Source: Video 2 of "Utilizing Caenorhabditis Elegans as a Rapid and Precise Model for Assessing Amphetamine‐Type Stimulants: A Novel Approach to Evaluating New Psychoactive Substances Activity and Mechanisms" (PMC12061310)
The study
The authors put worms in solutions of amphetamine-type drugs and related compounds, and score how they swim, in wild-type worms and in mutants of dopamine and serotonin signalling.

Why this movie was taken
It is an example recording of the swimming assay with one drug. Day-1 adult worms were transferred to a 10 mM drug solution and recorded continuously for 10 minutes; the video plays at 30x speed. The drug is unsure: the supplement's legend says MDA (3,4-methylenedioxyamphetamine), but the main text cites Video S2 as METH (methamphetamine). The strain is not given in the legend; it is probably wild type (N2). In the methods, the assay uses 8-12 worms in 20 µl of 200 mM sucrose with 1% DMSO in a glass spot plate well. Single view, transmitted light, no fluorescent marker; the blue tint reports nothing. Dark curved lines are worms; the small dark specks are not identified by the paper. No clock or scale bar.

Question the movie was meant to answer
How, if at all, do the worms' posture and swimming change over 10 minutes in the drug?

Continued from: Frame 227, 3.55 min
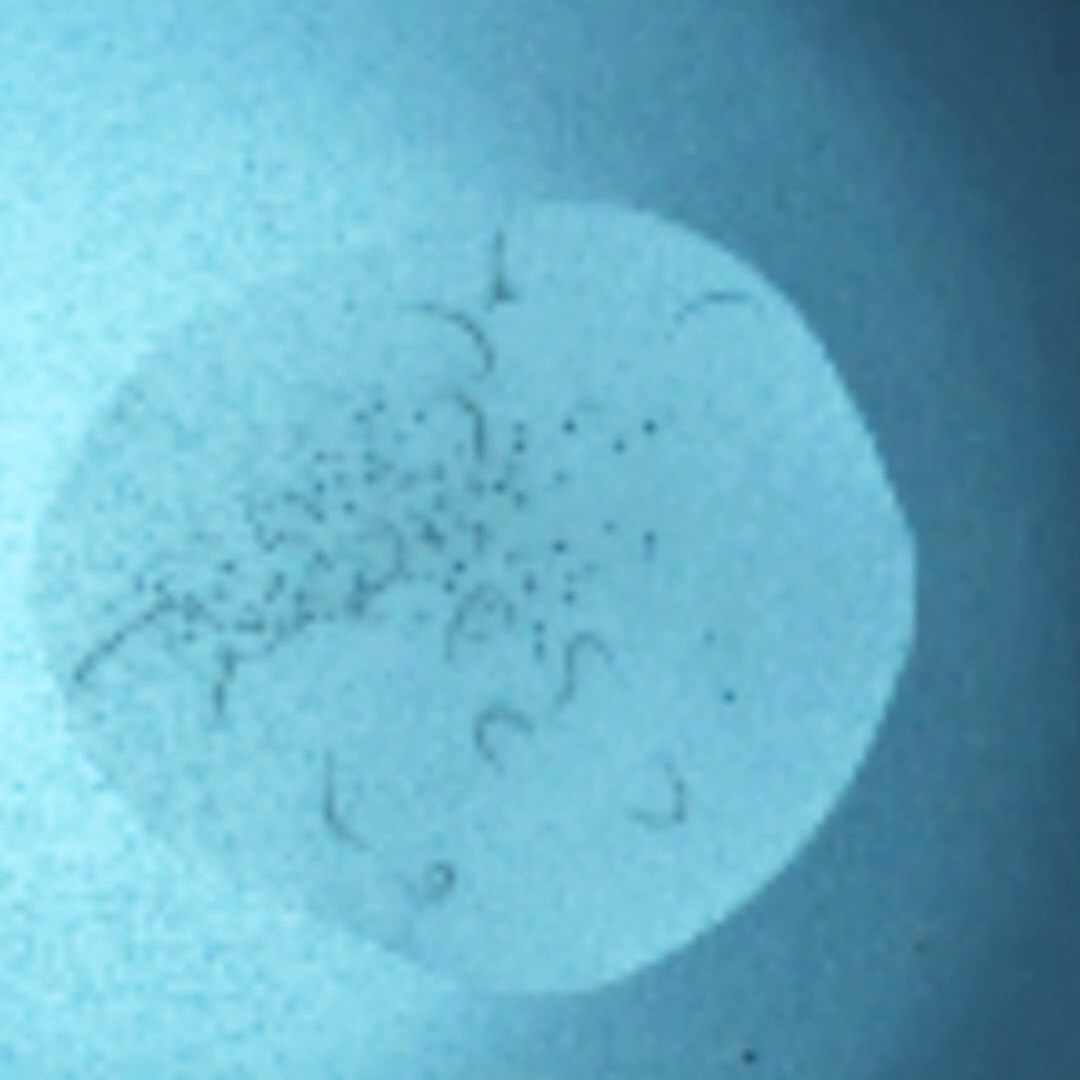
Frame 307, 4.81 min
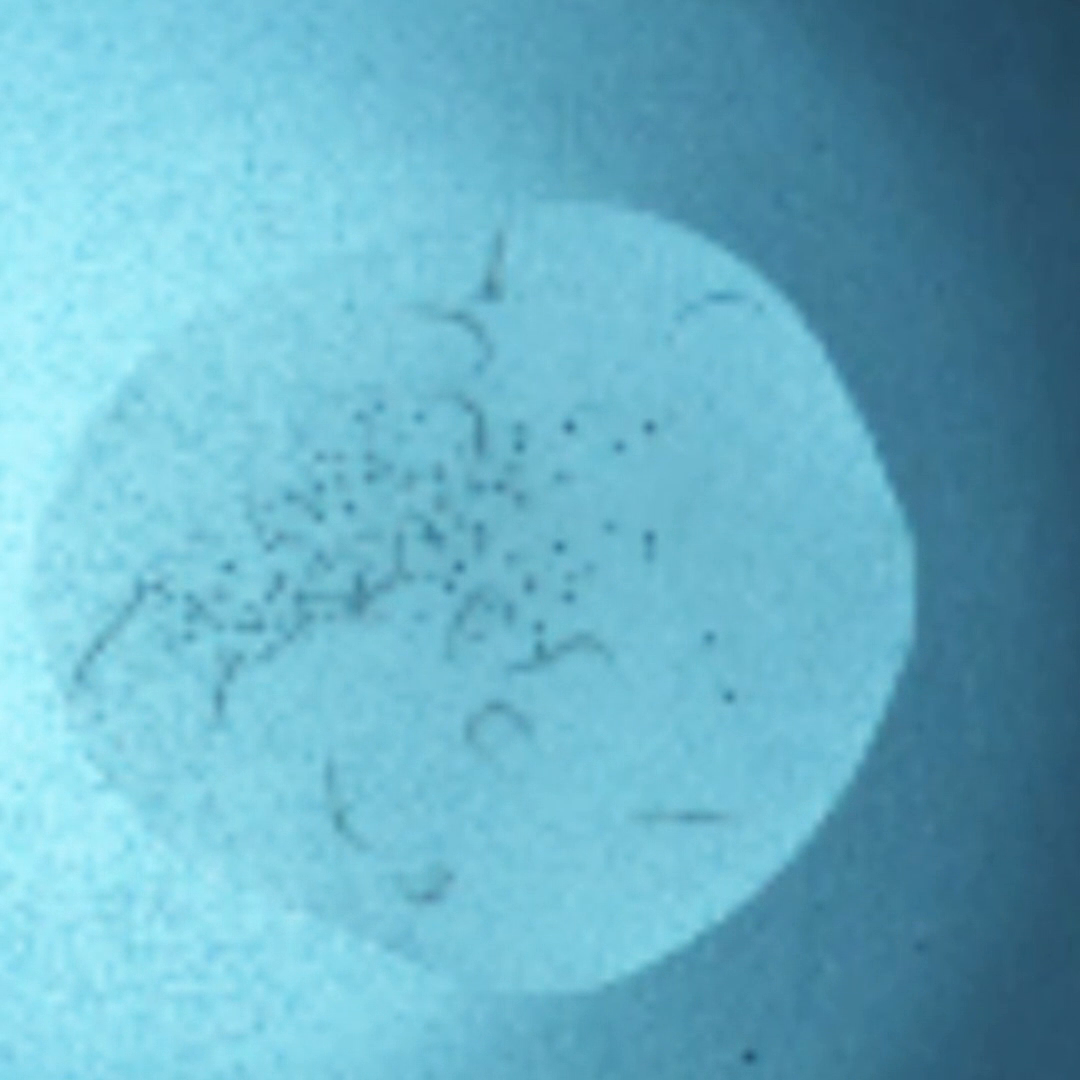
The worms' swimming has largely given way to held postures. Over about 75 seconds, most keep both place and overall shape, including the upper C and the L in the lower drop; one worm's dark end stays put while its body only tilts. Rhythmic swimmers would be unlikely to return to matching phases at every sampled moment, so the motor rhythm is probably very slow or often paused.

The failure is not uniform paralysis. The lower-right worm opens from an angular bend to nearly straight, then stays straight for roughly 25 seconds, so its sustained one-sided contraction has released without swimming resuming. Excess dopamine could produce such a pause. The sucrose alone is a weaker explanation, because in other work wild-type worms kept swimming at a steady rate in 10-minute tests at 100-300 mOsm sucrose (PMC3411251), although the strain here is not confirmed. The lowest central arch tightens almost to a ring and reopens, the bottom ring loosens into a short hook, and the central S stretches into a shallower wave. The worm at the left rim swings once and returns, its outer end nearly fixed.

The specks barely change, giving no support for egg laying.

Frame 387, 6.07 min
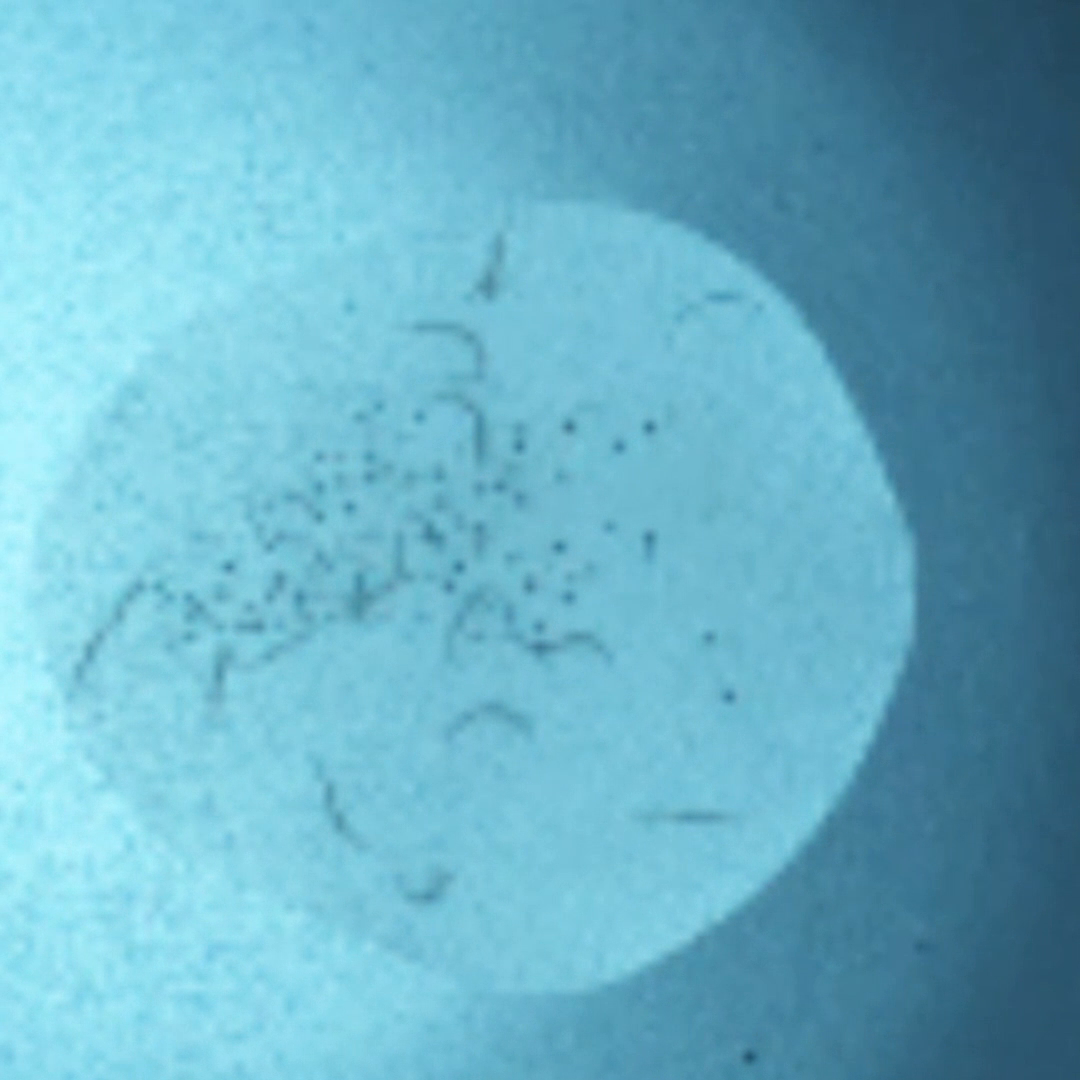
The worms are now close to immobile, and what movement remains is mostly slow and small rather than rhythmic. Over about 75 seconds nearly every animal keeps its place and overall curve, including the small hooked worm just below the upper C and the short hook at the bottom. The straight worm at the lower right has now held its shape for roughly 100 seconds.

Some motor output or muscle relaxation persists. The lowest central arch widens in small steps into a shallow arc that still faces the same way, the lower L opens slightly, and the upper C becomes squarer late on. The worm at the left rim bows from nearly straight into a shallow arc, and the shallow wave beside the centre also flexes a little. No full opposite bend is visible, though brief ones could fall between samples.

The varied postures argue against one shared contracture or flaccid state, and fit failing rhythmic drive better. Dopamine acting through DOP-3 is one candidate; an effect of the vehicle, fatigue or a later block in muscle remains possible. Unchanged specks give no evidence of egg laying.

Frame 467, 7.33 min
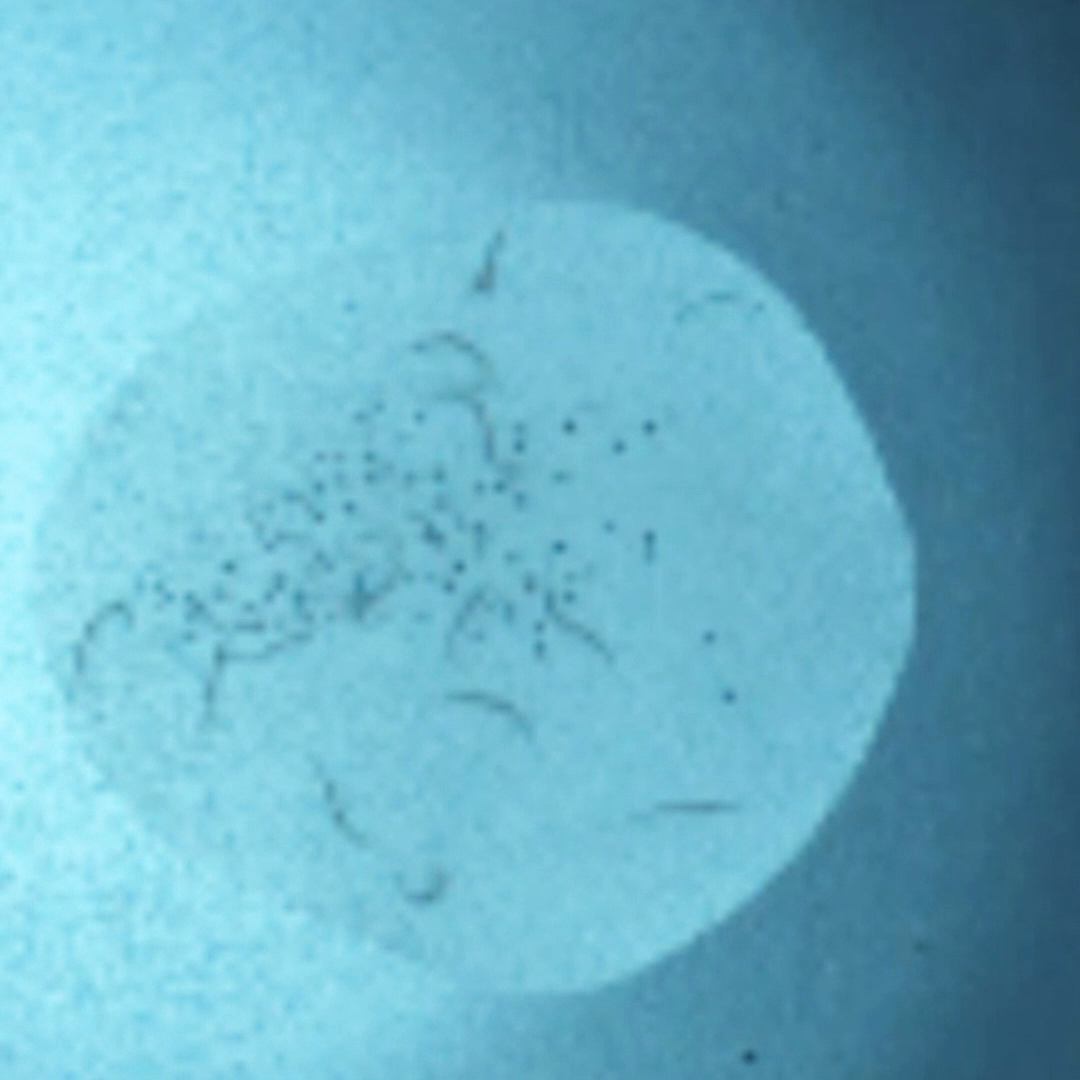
The worms remain nearly stationary, but their body-wall muscle has not shut down completely: several slowly change posture over these 75 seconds without resuming a visible swimming rhythm. The worm at the left rim goes from a shallow arc to a deep hook, its inner end curling over in the second half. This is hard to explain by passive relaxation alone and weakens a complete block in muscle. The shallow wave beside the centre loses its bends late on and becomes nearly straight, so opposing contractions along its body have probably relaxed.

Other changes are small. The upper C rounds into a broader arc early and then holds, the lowest central arch tilts and flattens, still facing the same way, and the long-straight worm at the lower right shifts slightly and kinks near one end. The hook at the bottom and the worm with the dark end barely change. Sparse, uncoordinated motor drive fits this better than uniform paralysis; the drug, its vehicle and fatigue cannot be separated here.

Specks now distinct beside the two moving worms were uncovered as the bodies moved off them, and almost no new ones appear, so egg release is not supported.

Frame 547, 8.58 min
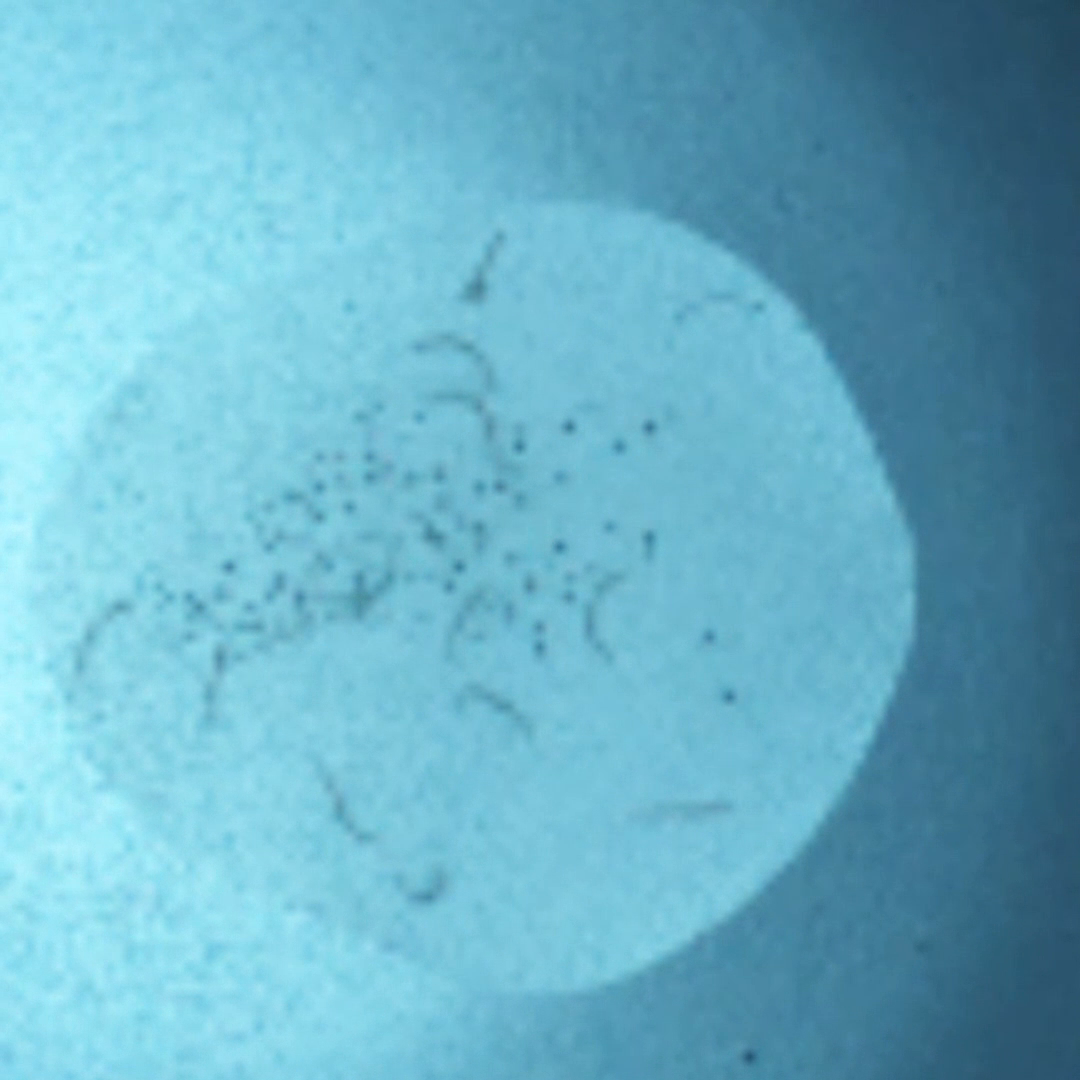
The worms remain nearly immobile, but the motor circuits of at least two can still trigger strong bends. The worm beside the centre, nearly straight after its waves relaxed, curls into a C within about six seconds, one end swinging across while the other stays nearly fixed, then keeps that shape for over a minute. The hooked worm at the left rim deepens its curl, uncurls until almost straight, curls again within about 15 seconds and opens once more. Passive relaxation would not produce either, so their body-wall muscle can still contract. The missing element is more likely repeated switching between sides, as if motor drive now comes in isolated, slow episodes.

The lowest central arch flattens gradually into a shorter, shallower curve that still faces the same way; this could be partial relaxation or a change in tilt. The upper arc, the straight worm at the lower right and the bottom hook barely change. Dopamine-linked inhibition of the swimming circuit remains possible, but fatigue or a vehicle effect could also make movement this rare. The specks stay in place, giving no evidence of egg laying.

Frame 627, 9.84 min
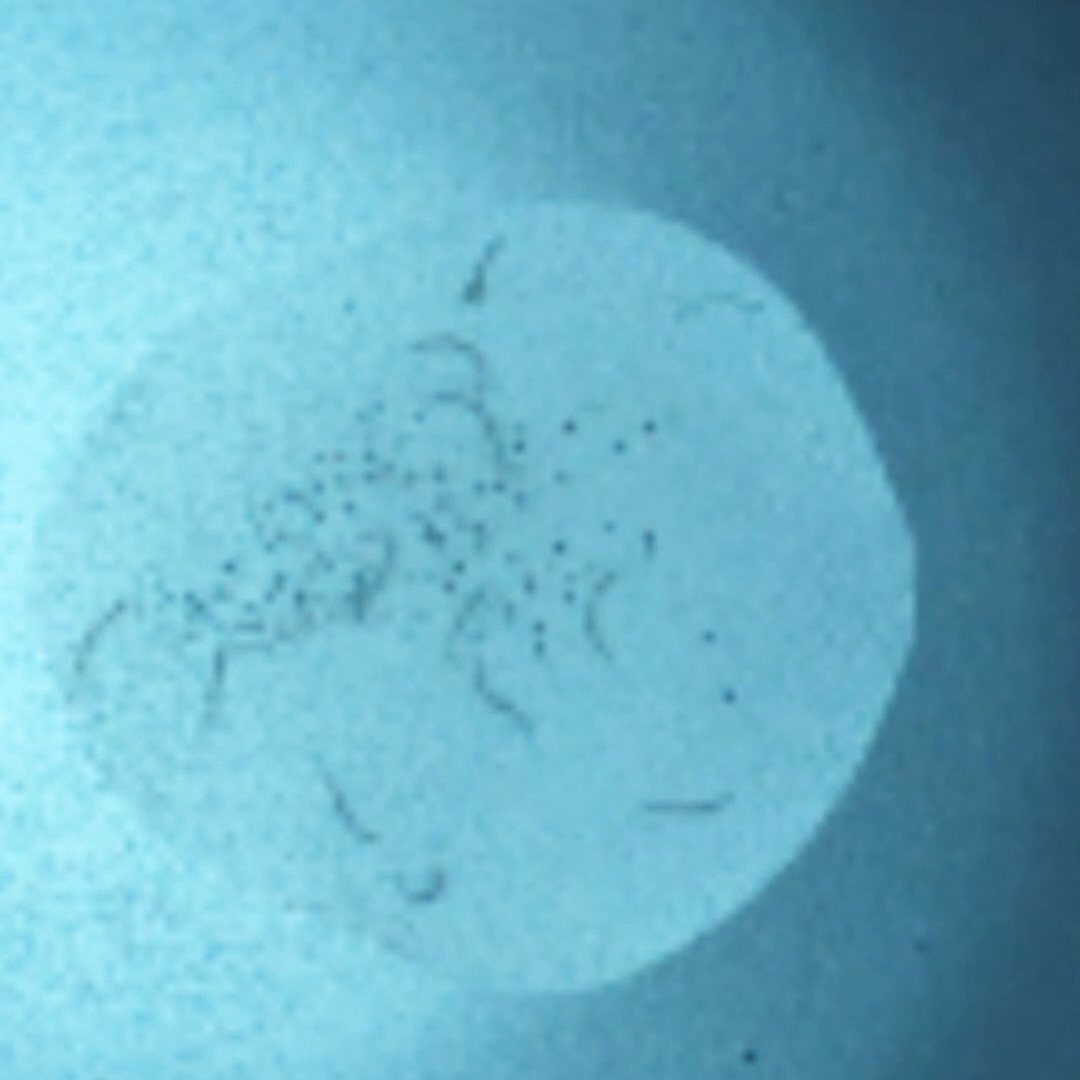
The worms end the recording almost immobile, but one motor circuit can still switch bending sides. The lowest central worm, the former arch, holds its shape for about a minute. Then, within the last 15 seconds or so, one end swings across and the curve of that part of the body reverses. This is the first clear opposite bend in this worm since it stopped swimming, and it shows that muscle on both sides can still contract. Switching is probably rare rather than abolished.

The worm at the left rim curls its inner end once more and opens again, repeating its slow bend toward the same side. The long-straight worm at the lower right turns up one end slightly, and the two upper arcs change a little. The C right of centre and the bottom hook hold still.

Over nearly ten minutes in the drug, active bending gave way to deep one-sided coils, then to varied, held postures with isolated movements. This fits failing rhythmic drive, possibly through dopamine, better than complete muscle paralysis. Sucrose alone would not be expected to stop wild-type worms (PMC3411251), but without a drug-free control or mutants, the vehicle, an unconfirmed strain and fatigue remain alternatives.

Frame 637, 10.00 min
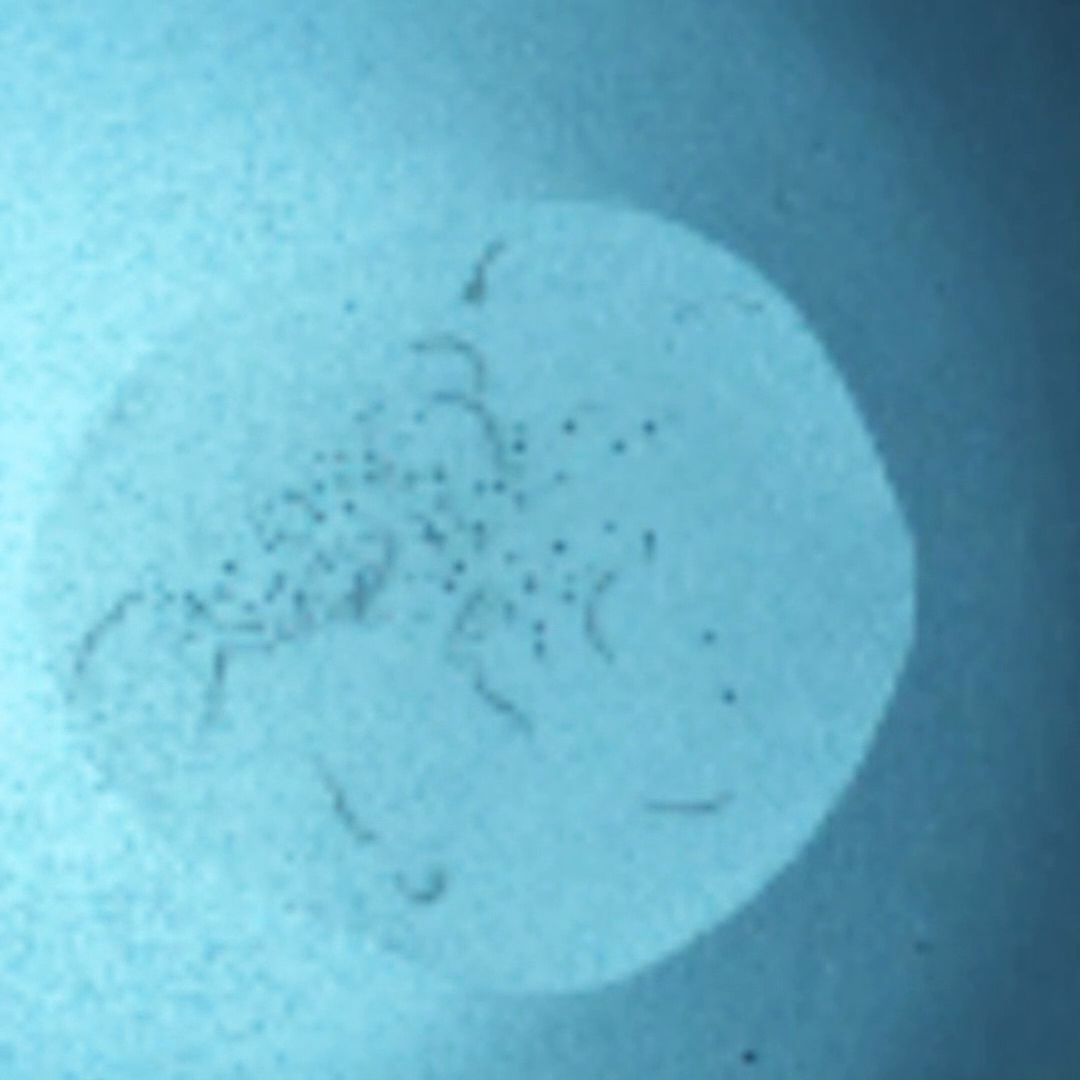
The worms' motor circuits show no resumption of swimming in these last ten seconds or so: every adult keeps its place and curve, with differences no larger than image flicker. A normally swimming worm would complete about twenty bending cycles in this time, so matching shapes at each sampled moment mean the rhythm is almost certainly paused, not just slow.

The lowest central worm, which had just reversed its curve, now holds the new one. Its switch was therefore an isolated event followed by another held posture, which supports rare, prolonged motor output over a returning rhythm. That recent bend also means stillness here is not evidence of death or complete muscle failure, at least in that animal.

The specks stay in place, so no egg laying is seen. Dopamine-linked inhibition remains a candidate for the pause, but this recording alone cannot separate it from osmotic stress or fatigue.

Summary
*C. elegans* swims when motor neurons alternately contract dorsal and ventral body-wall muscle, a rhythm tuned by dopamine and serotonin. The opening frames are stills from later in the same recording: 0.00 min repeats the picture at about 1.07 min, and 0.06 min matches about 4.2 min, so neither is a baseline. The drop then appears empty, and a pick delivers the adults at 0.16-0.22 min. By 0.25-0.41 min about a dozen worms bend actively and independently. By 0.47-0.57 min three have curled into rings or loops, while most neighbours still change curvature. From 0.97 to 2.30 min several keep bending toward one side, and coils loosen and re-form, so muscle still contracts and relaxes. Translocation and bending decline steadily: by 3.55 min most worms stay in place, and by 4.81 min most hold their postures, with movement between samples over 90% lower than at the start. From 6.07 to 10.00 min they are nearly immobile in varied shapes, broken by isolated bends: a deep hook (7.33), a C and a slow uncurling and recurling at the left rim (8.58), and a reversed curve (9.84). Failing rhythmic motor drive fits this better than complete muscle paralysis.

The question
The worms' posture and swimming clearly change during exposure, but the movie only partly answers the question because it cannot show that the drug is the cause. Active, varied bending (0.25-0.41 min) gives way to deep, one-sided coils in some animals (0.47-2.30), then to held arcs, hooks and straight lines (4.81-10.00). Of the frames shown above, 0.57 shows the coils; comparing 4.81 with 10.00 shows most animals near the same places, though several have changed shape. Beat frequency cannot be measured at this sampling. No drug-free control or mutant is shown. In other work wild-type worms kept swimming in 10-minute tests at 100-300 mOsm sucrose (PMC3411251), which makes sucrose alone an unlikely cause, but DMSO, handling, fatigue and the unconfirmed strain are not excluded. The paper's AMPH, METH and MDMA swimming movies also show deep coiling, so it is not peculiar to this compound; none is a vehicle control. Dopamine's role is untested here. The legend labels this movie MDA and lists METH as a separate movie, but the main text's citation leaves the drug uncertain.

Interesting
1. Some worms coil within about 20 seconds of transfer. Motor drive may become one-sided, or reciprocal inhibition may weaken; handling or osmotic shock could also act this fast. The coiling is clear, its cause is not. In the METH and MDMA movies most worms end as closed rings, whereas here the coils open into held arcs and lines. Compare drug with vehicle, and image calcium in dorsal and ventral muscle at high frame rate.

2. Nearly immobile worms still make isolated strong bends (7.33-9.84 min), some held for over a minute and some slowly repeated. Muscle can still contract, but rhythm initiation or side-switching may be suppressed. I am fairly confident of this in those animals, not in all. Test touch responses, optogenetic motor-neuron activation, washout, and *dat-1* and *dop-3* mutants.

3. Specks develop among worms in the upper and central drop between about 0.7 and 3 min, then stay in place. Each darkens gradually where it lies, typically over more than a minute, and some do so about a body length from any worm. Eggs laid through serotonin signalling should instead appear in one step beside an animal, so growing precipitate or other particles are more likely. No comparable cloud is evident in the AMPH, METH or MDMA swimming movies. I have low confidence in eggs and moderate confidence in particles. Use higher magnification, a wormless drop of the same solution, and egg counts before and after exposure.

